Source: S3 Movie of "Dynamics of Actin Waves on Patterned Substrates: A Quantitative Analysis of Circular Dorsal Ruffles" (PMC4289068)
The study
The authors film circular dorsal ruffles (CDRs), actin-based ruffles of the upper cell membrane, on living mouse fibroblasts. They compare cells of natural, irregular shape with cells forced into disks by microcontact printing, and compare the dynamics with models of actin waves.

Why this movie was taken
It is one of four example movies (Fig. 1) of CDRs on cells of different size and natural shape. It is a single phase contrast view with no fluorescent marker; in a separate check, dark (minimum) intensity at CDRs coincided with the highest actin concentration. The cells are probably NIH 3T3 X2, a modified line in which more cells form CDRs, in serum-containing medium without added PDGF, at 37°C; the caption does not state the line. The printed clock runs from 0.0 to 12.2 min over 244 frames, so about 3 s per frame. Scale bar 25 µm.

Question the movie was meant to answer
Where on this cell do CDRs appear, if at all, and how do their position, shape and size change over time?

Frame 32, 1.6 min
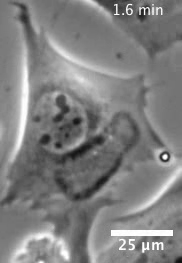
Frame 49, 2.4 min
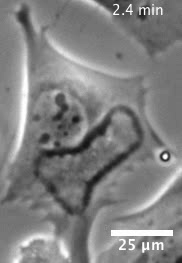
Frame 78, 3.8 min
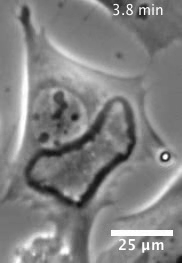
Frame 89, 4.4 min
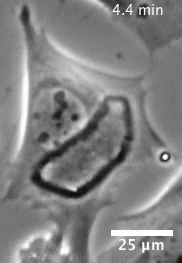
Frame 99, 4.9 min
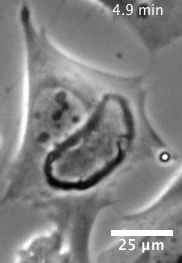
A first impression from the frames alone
The fusion site of the two ruffles seems to leave a lasting scar that later gives the kink, loop, spur and shed bright body. Seen: after the rings fuse (about 1.7-1.9 min), a pale band still separates the granular interior of the first ring from the smoother grey interior of the second, clearest at 2.7-3.8 min. The band runs toward the outer wall. The outer wall kinks there at 3.8-4.1 min. Within several µm of that place it then forms a step (4.5 min), a small loop (5.1-5.3 min) and a spur (5.8-6.3 min). The bright body appears there when the spur is cut off (6.5 min). The notes treat these as separate events. Inference: the merged wave may keep a structural or refractory memory of the collision, such as an unmatched fold or a strip of different actin state, which fails first under contraction. Annihilating fronts in a simple homogeneous excitable or bistable medium would leave no long-lived mark. The alternative is that this is simply the most curved part of the wall.

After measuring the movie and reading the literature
Merged ruffle broke near its join; cause unproven
In the one merged actin ring that could be followed to closure, the wall kinked, looped and left a bright droplet within 3-7 µm of the join, but one of three rings that were not seen to merge made a similar cusp, dark remnant and droplet, so the join is not shown to be the cause.

What could not be tested comes first. This is one merged ruffle in one cell. The only other fusion opened, S10, ends about 0.7 min after merging, so whether merged rings fail at their join more often than elsewhere cannot be measured. My own first explanation, corners pinned at the cell edge, was tested and came out against: the failing stretch lies 4.2-10.3 µm from the edge, while two intact stretches of the same wall lie about 3 µm from it.

What is seen: two rings meet at about 1.6 min, and the outer walls join near (123.5,149) px. The later corners, loop, spur tip, remnant and bright body lie 2.8-6.8 µm from that point, with drift of at most about 0.6 px. The grouping the first reader noticed is therefore real in this ring.

A continuous scar is not seen. The pale strip is faintly present before any ring, strengthens before or at contact, and drops from 50 to 13 grey levels by frames 84-86, before the loop opens. It is still at 34 at frame 78, when the kink starts, which counts for the first reader. The wall's weak spot is gone at frames 70-74 and a new one opens from frame 82, at nearly the same angle: the interruption speaks against a lasting visible defect, the return to the same place speaks for some bias. Only one of two seam ends fails, and irregularities form elsewhere on the ring. The bright body arises inside the wall while the dark spur tip is left outside, so it is not the severed tip.

Fusion is not necessary for most of the sequence. Of three rings not seen to merge and followed to closure, one (S11) forms a cusp, second corner, dark corner remnant and a bright body several µm from the cusp. All three fold, pinch or break and leave bright bodies. None forms a closed loop like frame 104.

The source paper reports merging and unstable decay separately, and a later model has fused fronts form one closed front. Macropinosomes forming where ruffles touch membrane are known in macrophages.

I conclude that the interpretation is unsupported, not excluded. Wall instability that does not need fusion is the best account (0.65); its cause and the identity of the bright body are untested. A fusion-left bias keeps about 0.1. The remaining novelty is one co-location in one cell.

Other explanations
1. Collision memory or seam scar, about 0.12. For: the 'against' list above. Against: band precedes fusion, wall weak spot erased at f70-74, one of two seam ends, S11.
2. Shared local substrate, about 0.15: cell interior that was already different between the two ring origins (faint pale strip and a bright granule from f1) may govern both where the rings meet and where the wall later fails. Untested; a cell-edge version is not supported by a check.
3. Chance co-location, about 0.08 as the whole account. With perimeter about 130-160 µm, ±5 µm around two seam ends covers about 13%; with about four defects, at least one falls there about 40% of the time, assuming random placement (my estimate, not a test).
4. Most curved part of the wall: not supported; about 78th-81st percentile at f66-74, from an approximate contour that includes a tail artefact.
5. Phase halo for part of the band brightening: an equally bright patch lies elsewhere inside the ring (170 vs 172, f70). Not separable here.

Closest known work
Nearest: PMC4289068 (source, passages opened): same cells; fusion of CDRs and unstable wavefront decay, reported separately. What is left as new is only the co-location of one late wall failure with one fusion point.
PMC5481797 (passages opened): model in which two colliding circular fronts fuse into one closed front, said to agree with experiment. No seam or later defect in the passages read.
PMC8355319 (passages opened): macropinosomes mostly form where ruffles collide with adjacent membrane, often several per ruffle area; macrophages, 3D fluorescence. Supports a macropinosome reading of the bright body by analogy only.
PMC3080874, PMC5902610: abstracts only.

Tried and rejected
Cell-edge pinning: tested in a check and not supported (failing stretch mostly farther from the edge than intact stretches); removed from the explanation. Wide-window tracking lost the bright body and dark tip; replaced by a narrow band-passed track for the body and by eye for the tip. Contour segmentation failed at f50 and f60 and was wrong at f76. S11 grey levels not compared with the main movie because display scaling differs. The third search was off-topic, so absence of papers on seams is weak evidence.

